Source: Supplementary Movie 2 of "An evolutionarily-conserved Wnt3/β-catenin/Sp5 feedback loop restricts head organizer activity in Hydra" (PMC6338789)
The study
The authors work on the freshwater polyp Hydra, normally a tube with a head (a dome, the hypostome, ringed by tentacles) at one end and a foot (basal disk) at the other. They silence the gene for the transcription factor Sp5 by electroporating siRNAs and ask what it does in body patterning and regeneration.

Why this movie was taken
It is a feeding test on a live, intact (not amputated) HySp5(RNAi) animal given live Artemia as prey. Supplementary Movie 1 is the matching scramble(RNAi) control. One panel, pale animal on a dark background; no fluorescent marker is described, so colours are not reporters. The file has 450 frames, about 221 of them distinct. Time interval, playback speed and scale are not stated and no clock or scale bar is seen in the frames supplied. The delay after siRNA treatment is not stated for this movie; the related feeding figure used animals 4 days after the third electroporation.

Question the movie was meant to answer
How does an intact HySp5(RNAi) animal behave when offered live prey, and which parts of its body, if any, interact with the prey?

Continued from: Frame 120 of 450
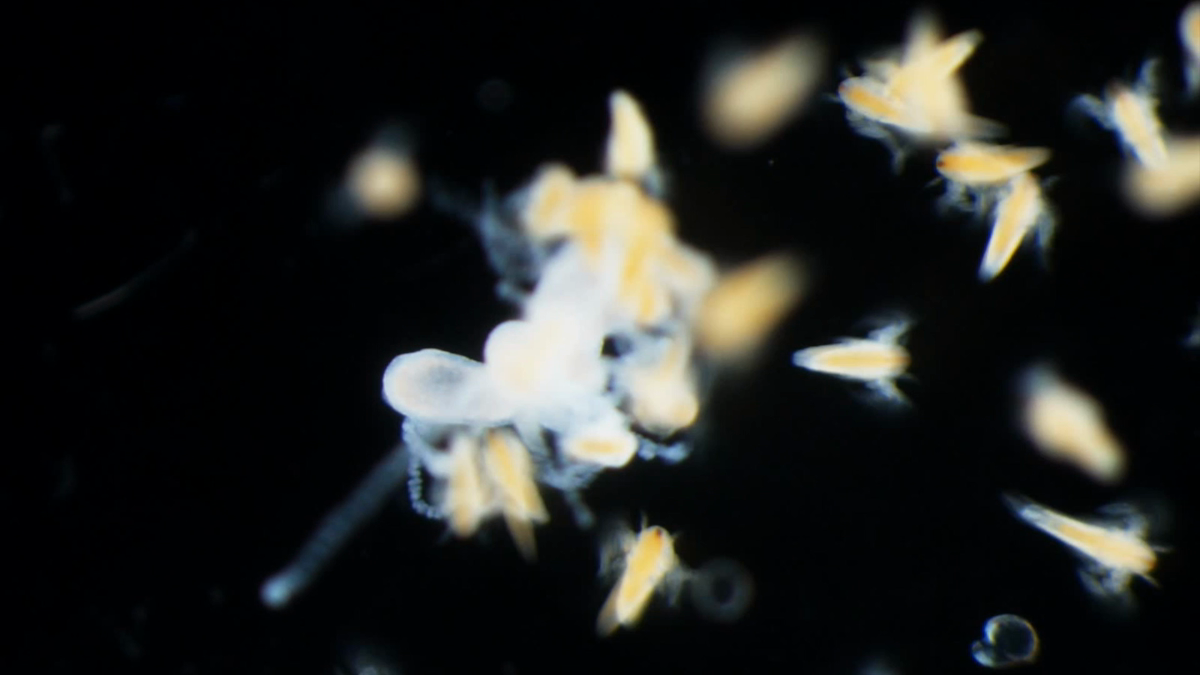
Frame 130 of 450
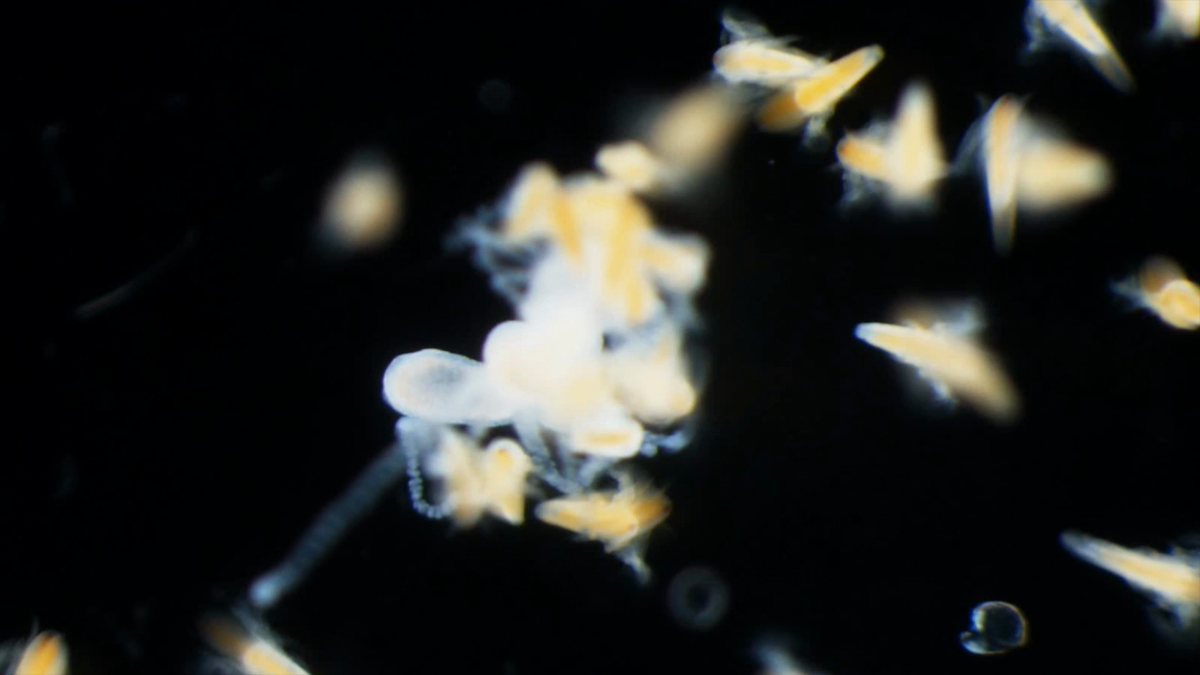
The polyp keeps adding prey to tentacle groups that are already loaded, while its body axes stay almost still, so the contraction bout has ended. The far dome's second nauplius has turned sharply end-on yet stays beside the first, inside the curled tentacles. Having lasted the whole interval, this contact now looks more like nematocyst tethering than chance.

A free nauplius below the body drifts up, flips abruptly between upright and crosswise, and ends against the lower tentacles that hang between the two sites. The flips could be its first tugs on a tether or simply limb strokes. The upper crown's outermost nauplius folds down against the packed catch but does not leave, as struggling, attached prey would.

The blurred nauplius beside that crown slides down over the lower cluster and keeps going, so that by the end it veils the centre of the body. It never stops or pivots at a tentacle, so it is probably passing at another depth. No mouth visibly opens and no catch disappears inward, so capture still outpaces any visible swallowing.

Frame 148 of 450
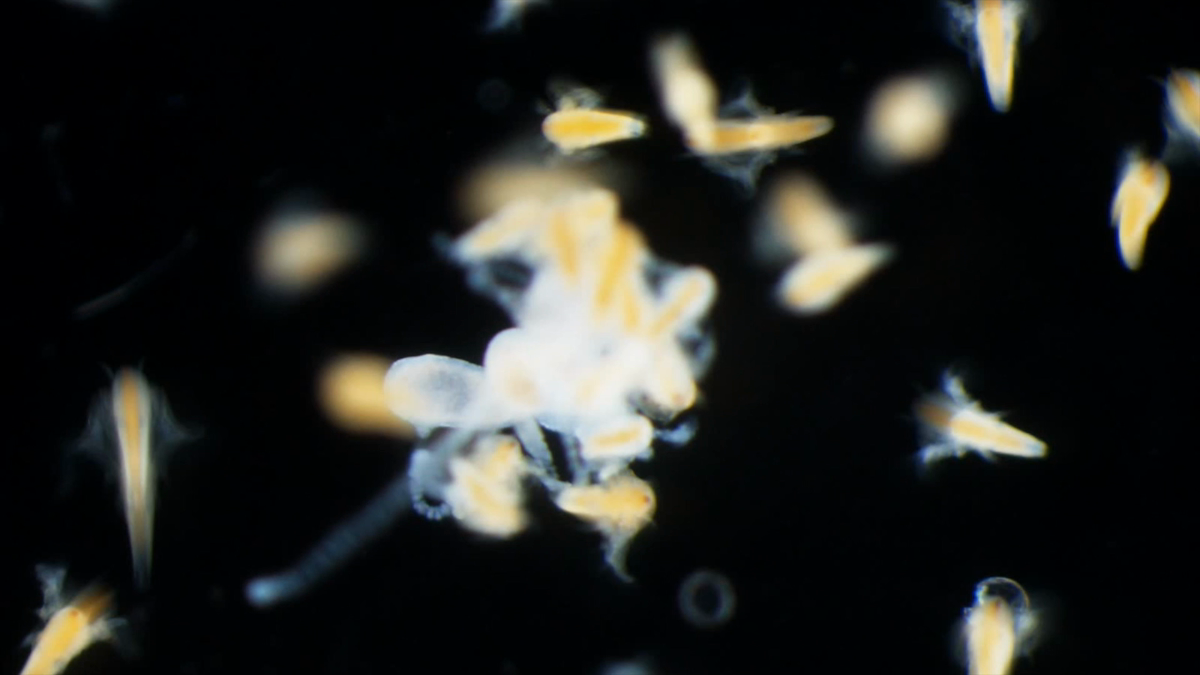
The polyp is retaining most of its catch, but not every nauplius that touches it, so contact alone does not prove capture. At the upper crown, the pale outermost nauplius appears to come loose and swim away, so I was probably wrong to read its struggling as attachment; a blurred neighbour crosses it, leaving some doubt about identity. The inner nauplii stay packed around the dome and move slightly toward the body, suggesting a small renewed shortening.

The prey on the hanging lower tentacles turns repeatedly yet ends closer to the body, now more likely tethered than lingering by chance. The far dome's curled tentacle draws into a tighter loop beside its catch, probably by muscle contraction. The yolk-rich nauplius that emerges beside this dome is not one of its catch: it is the blurred swimmer that has been crossing the whole animal, and it continues past the far dome, out of reach.

As that swimmer clears the body, a narrow yolk streak is left in the central tissue next to the middle dome's own warm centre. It is probably prey lying on the body, perhaps the pale nauplius that stopped at this dome earlier, but the veiling breaks its track. No mouth visibly opens.

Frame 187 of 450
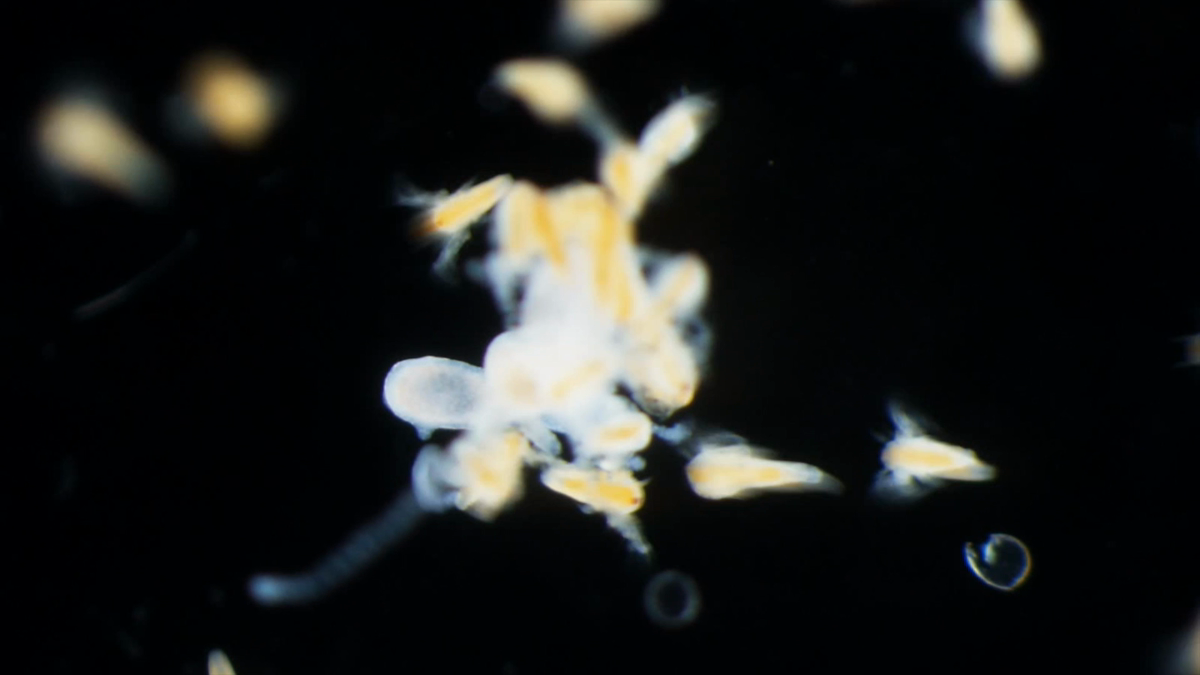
The polyp's upper crown keeps meeting prey without clearly adding to its catch. The inner nauplii stay packed lengthwise around the dome. Several newcomers swim in and turn among the outer tentacles, and by the end one sits on each side of the crown's tip. One that lingered beside its outer flank is no longer there and cannot be traced, so these contacts are too fresh to call captures. Tentacles already loaded may have fewer free nematocysts, but nothing here measures that.

The far dome's catch stays against its curled tentacles, while the swimmer that had crossed the body leaves for good. Another nauplius touches or overlaps the long stalk's tip, turns and leaves, and the stalk does not respond, so either this banded process has few ready nematocytes there or the two lay at different depths.

The prey below the hanging lower tentacles moves slightly closer as they shorten, a slow transfer. The yolk streak on the central tissue persists in place, turning a little, as stationary prey would. No mouth visibly opens and no prey disappears inward.

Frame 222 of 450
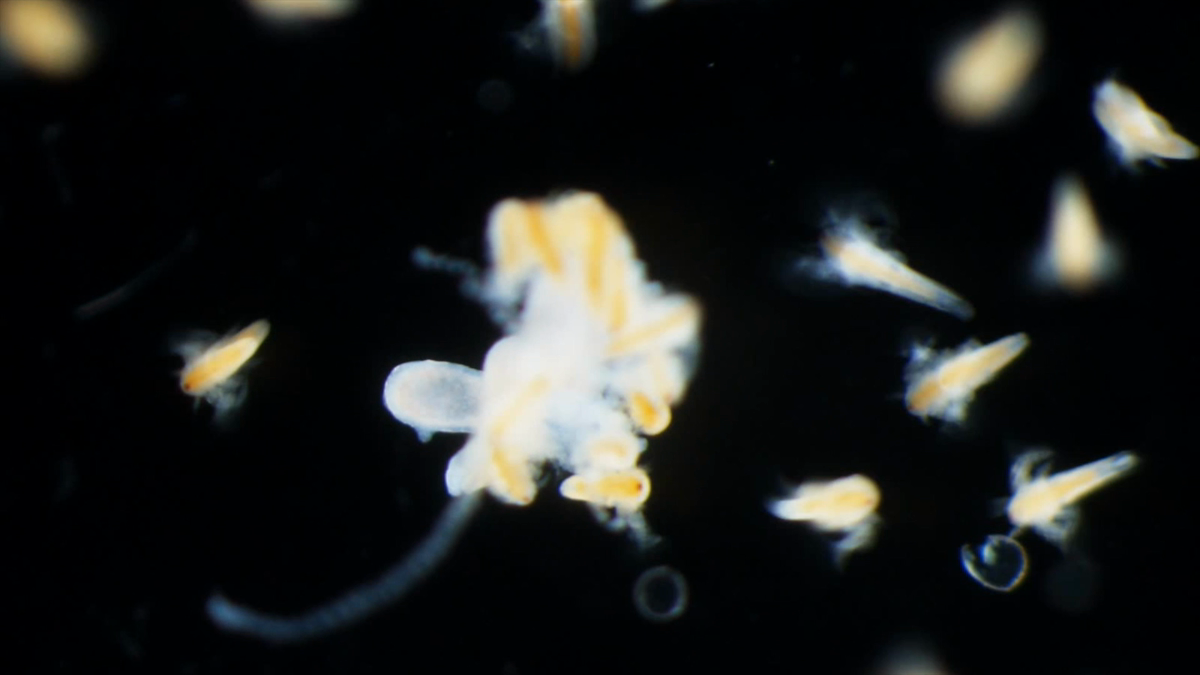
The polyp now keeps its inner catch but takes no clear new prey, even though swimmers still come within reach. The newcomers at the upper crown all leave early in the interval, so they were brief contacts, while the inner nauplii stay packed around the dome. One on the crown's inner flank turns to lie flatter against the others, as a tethered animal would. Another swimmer brushes past the lower tentacles and departs. Depleted nematocysts or satiety-like inhibition of discharge could explain this, but so could simple misses.

A thin, beaded tentacle becomes exposed beside the upper crown, and the long stalk slowly lengthens and curves, probably as its longitudinal muscle relaxes. Its slender, banded form favours a tentacle over a foot.

The far dome's catch is drawn tighter, its curled loop no longer distinct. The separate streak on the central tissue swings round until its end meets this catch, so the two look like one line of yolk across the middle dome. It is probably two prey lying end to end, moved by tentacles; swallowing would need an open mouth, and none is visible.

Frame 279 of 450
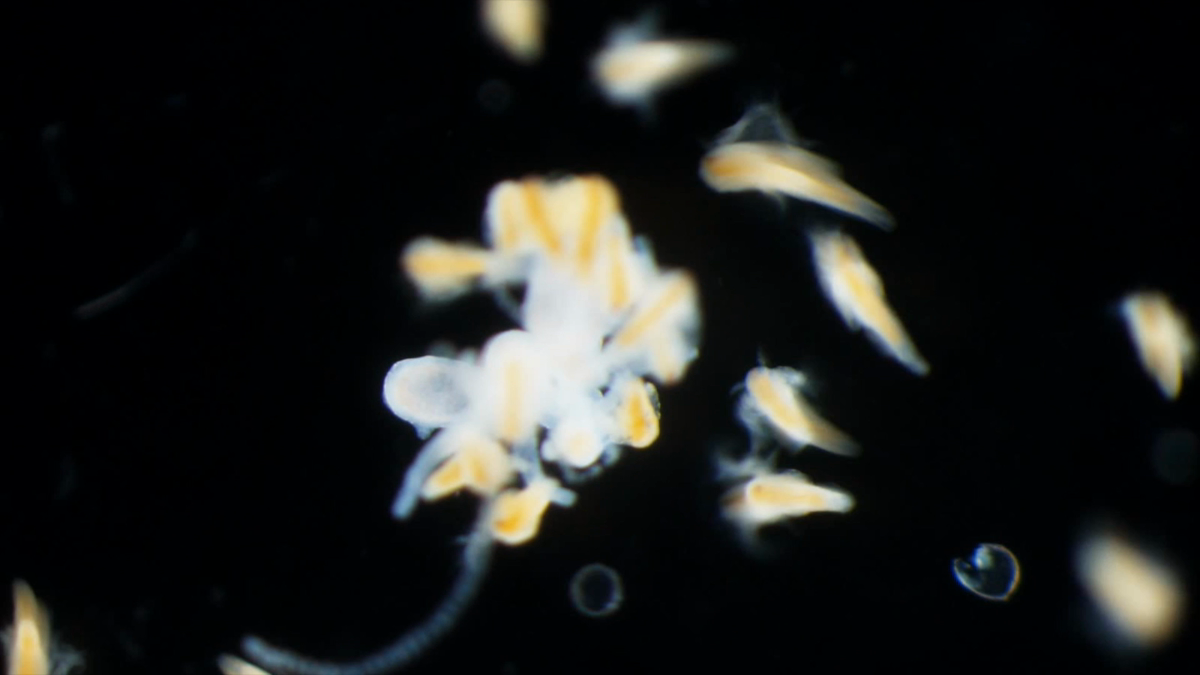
The polyp's upper crown is probably still able to capture, which weakens my suggestion that depletion or satiety had shut discharge down. A nauplius swims in from beyond the crown, touches its outer edge, then swings crosswise by the tip of the thin beaded tentacle exposed earlier. It turns repeatedly and ends with its narrow end fixed to a short, pale stub on the crown's inner side, probably a contracted tentacle, while other swimmers pass. The thin tentacle withdraws separately, without the prey, so it touched this nauplius but did not keep it.

At the hanging lower tentacles, the prey stays put at first, then quickly turns end-on and shifts beneath the far dome. Tentacle bending probably carries it, though limb strokes could help. A far-dome tentacle meanwhile uncurls and extends, probably as its longitudinal muscle relaxes.

The line of yolk now resolves into prey by the far dome's tentacles and a separate, pale-bordered streak, which swings to lie along the middle dome. Such turning fits prey on the surface better than prey inside the gut, though swallowed prey seen through the body wall is not excluded, and no mouth is visible.

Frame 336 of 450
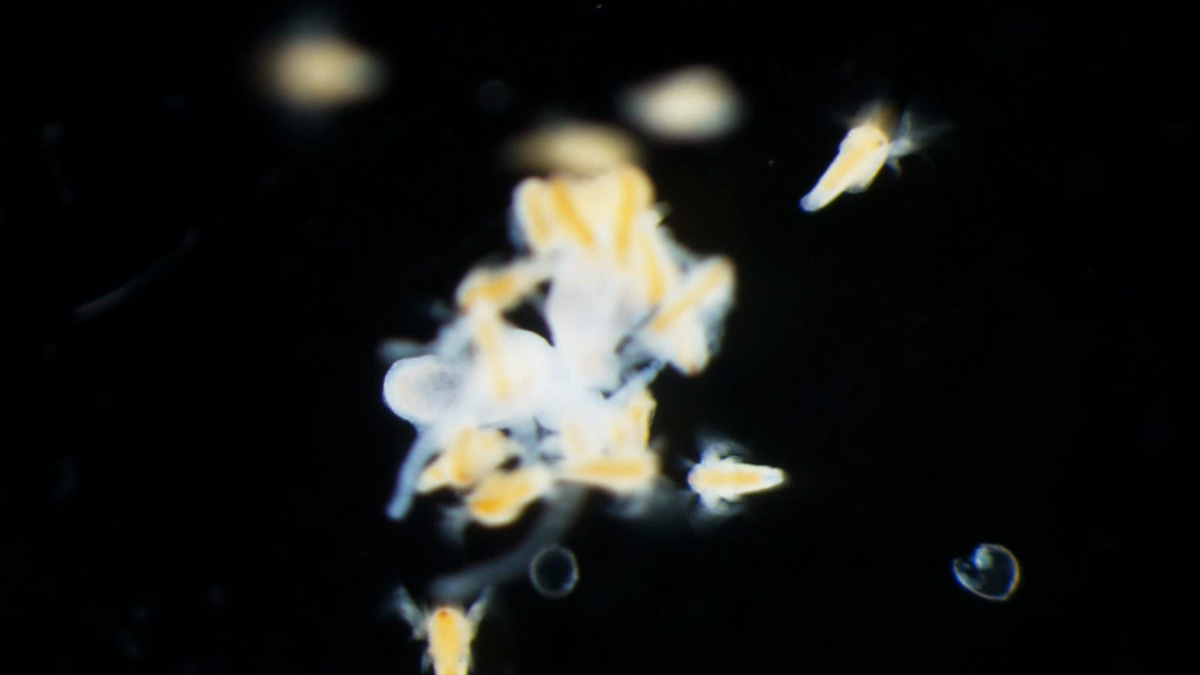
The polyp's hanging lower tentacles now probably take another nauplius, so discharge is still not exhausted. It swims in from outside, turns beside the tentacles and ends crosswise against the lower cluster, slightly closer to the body, as tethering followed by tentacle shortening would produce. The contact lasts while other swimmers leave, but is still recent.

The long, banded process shortens steadily to less than half its visible length without clear prey on it, probably through its longitudinal muscle, as in a tentacle retracting; its blurred tip suggests some tilt in depth too.

The upper head axis swings gradually away from the middle dome, by about a quarter of a nauplius length, with its packed prey still in place, and a gap opens between them. The nauplius on the crown's inner side keeps its attachment and ends closer to the middle dome, making capture more likely. Late on, a swimmer slips behind the crown's outer flank; it may be passing.

The streak on the middle dome shifts and now projects past its edge as a narrow tip, so at least part of that prey is outside, weakening the swallowing interpretation. No mouth visibly opens.

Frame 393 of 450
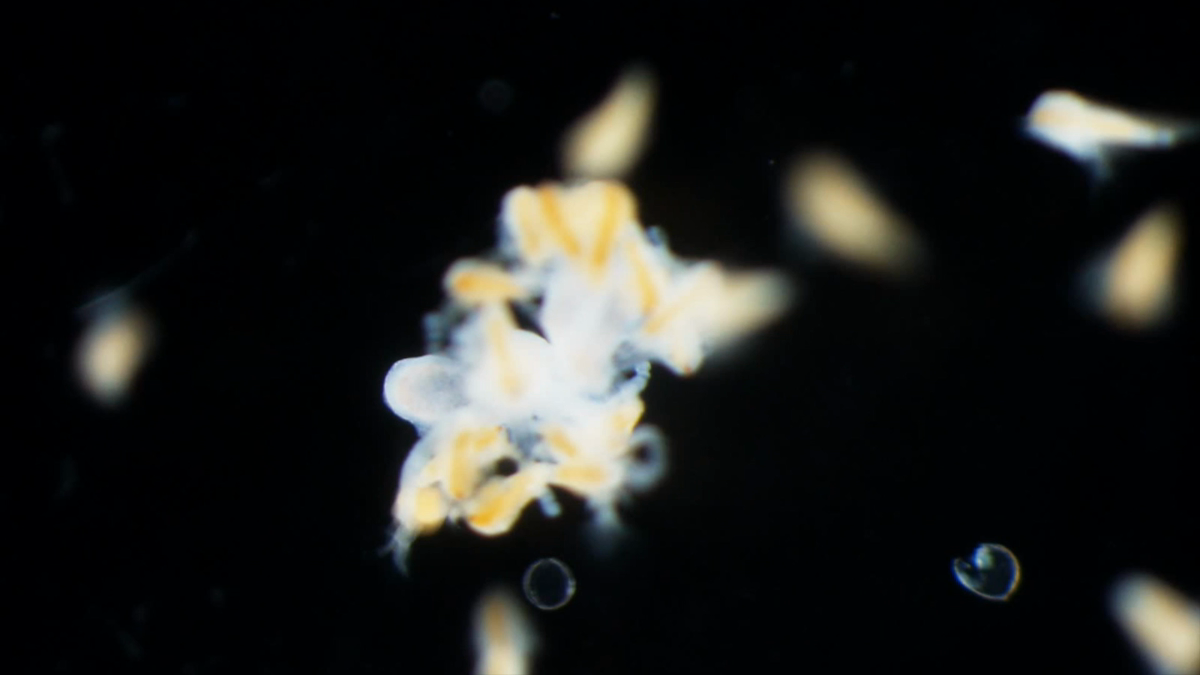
The far dome's tentacles probably make a fresh capture, showing that this region can still take prey late in the trial. A nauplius swims up beside the tentacle that had uncurled and extended, lies along it, then turns end-on at its outer part. It stays there, limbs outward, while the tentacle is drawn into the clump, as nematocyst tethering followed by muscle shortening would produce.

The lower cluster keeps the nauplius it took last, but another pushes in beside it, pivots and swims away. The swimmer that slipped behind the upper crown comes out on its inner side, next to the prey held there, and also leaves. Overlap or touch is therefore not enough to show capture.

The long process below withdraws to a blurred stub, and a prey-free tentacle beside the middle dome swings inward, both probably by muscle contraction. A second, curled process appears at the outer side of the lower cluster. The upper crown swings a little farther out, then back toward the body by about a fifth of a nauplius length with its packed catch in place; the blurred nauplius over its flank has only just arrived, perhaps at another depth. The middle-dome streak is unchanged and no mouth visibly opens, so ingestion remains unshown.

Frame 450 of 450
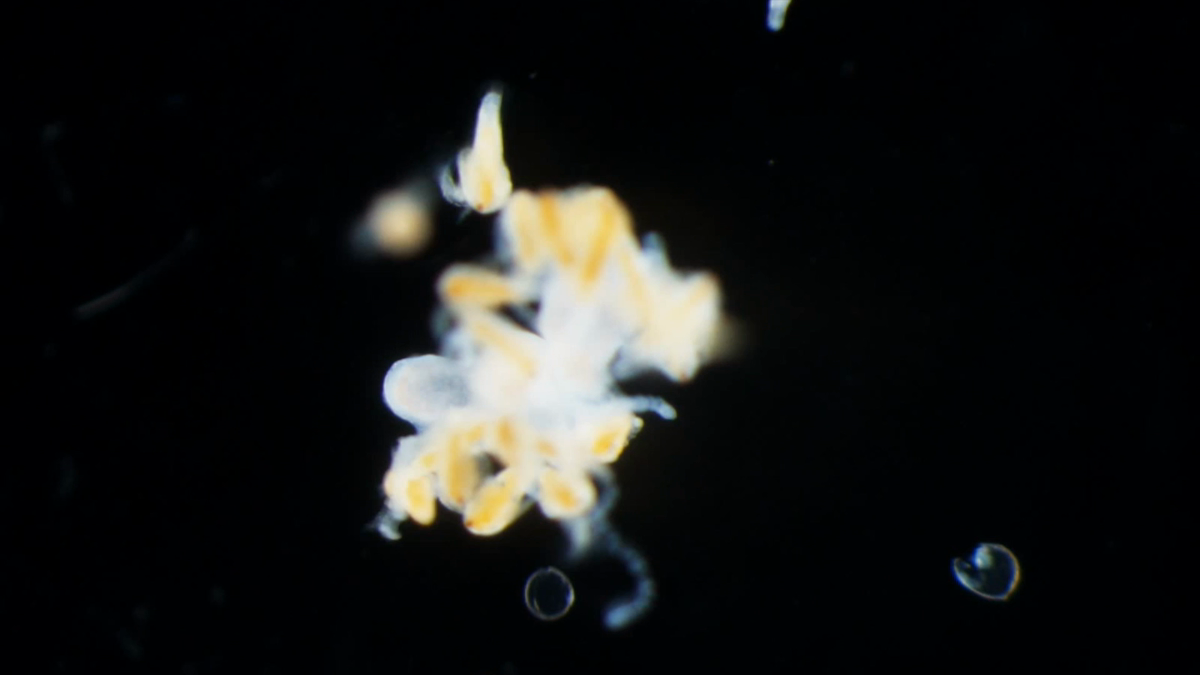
The polyp ends the trial holding prey at several tentacle groups, while tentacles without a catch relax and search again. A curled process below the lower cluster unfurls early, then stays out as a long, beaded thread, probably as its longitudinal muscle relaxes. Its beading fits rows of battery cells, so it is a tentacle rather than a foot.

A nauplius swimming up from below enters the far dome's tentacles and is not clearly seen leaving, so it was probably caught, though the crowd hides it. The blurred one at the upper crown's flank lingers while shifting around its edge, making tethering more likely but overlap still possible. Another has just touched this crown; others pass over it and leave.

The middle-dome streak pivots to lie obliquely, as prey outside the wall would, further weakening my swallowing reading. Several regions of this HySp5(RNAi) animal therefore probably capture prey, but no mouth visibly opens, so separate working mouths remain undemonstrated.

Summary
In Hydra, battery cells on the tentacles discharge nematocysts that tether prey, epithelial muscle shortens the tentacles, and the hypostome opens to swallow. With Sp5 silenced, this animal already carries tentacles on several body regions at frame 1. Nauplii reach it by about frame 26, and the two nearer groups (upper crown, lower cluster) probably hold prey by frames 48–63. A pale nauplius glides across the body, stops beside the middle dome at about frame 46 and stays. The far dome's tentacles make first contact at about frame 75 and probably hold two nauplii by frame 130. Between frames 91 and 120 the upper axis shortens by about two-thirds of a nauplius length and its nauplii travel inward with it, the best evidence of attachment. Many contacts fail, and at least two swimmers cross behind or in front of the animal without being caught, but probable captures resume in frames 279–393. By frame 450 prey is packed around the upper crown and along the lower side, while a prey-free, beaded tentacle extends. I saw no mouth open. The streak on the middle dome, which first suggested swallowing, turns and projects past the dome's edge, so it was more likely prey lying outside. Frame numbers cannot be converted to real time.

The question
The movie answers partly. The intact HySp5(RNAi) animal responds actively to prey: tentacles at three or more sites contact and probably hold nauplii, then shorten and draw them toward the body. Frames 63, 99–120, 222 and 450 show this best. The scramble control in Movie 1 holds prey only on the tentacles of its single head at one end of a smooth tube, so capture at several sites goes with the extra tentacle groups. The extra groups therefore probably have working nematocytes and muscle, in line with the authors' caption that ectopic heads catch prey and with the multiheaded phenotype of Sp5 knock-down (PMC11201823). The movie does not show that each region has a hypostome with a working mouth, because no ingestion is visible and prey hides the likely mouth sites. One animal and one control cannot by themselves attribute the phenotype to Sp5 loss; that needs replicates.

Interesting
1. Body regions contract partly independently. Between frames 91 and 120 the upper axis moves about two-thirds of a nauplius length while the far dome moves less than a twentieth. In a normal polyp, oral and peduncle nerve networks coordinate contraction of the whole body (PMC8324302). Each extra head may have its own oral network, or prey load may act locally. High confidence in the motion, low in the cause; calcium imaging of neurons and epithelial muscle, with and without prey, would test it.

2. Capture outpaces visible swallowing, but this is not evidence of a defect. Prey stays packed at the upper crown from about frame 120 to the end; in the control, prey also stays outside on the tentacles through its last frame, 450. Both movies are probably too short or too blocked to show ingestion. Filming longer from several angles and tracing labelled prey into the gut, against controls, would show which domes have working mouths.

3. No foot is clearly visible, unlike the control, whose tube ends in one. One of the two stalks present at frame 1 is a beaded tentacle. The long one, cross-banded from the start, lengthens by frame 222 and shortens by frame 336, apparently without holding prey; it resembles the control's out-of-focus tentacles and is probably a tentacle with few ready nematocytes, or one lying out of the prey's depth. The foot may be hidden beneath the body or lost. Moderate confidence in the tentacle reading, low in the fate of the foot; nematocyte staining and a basal-disk peroxidase assay would settle both.

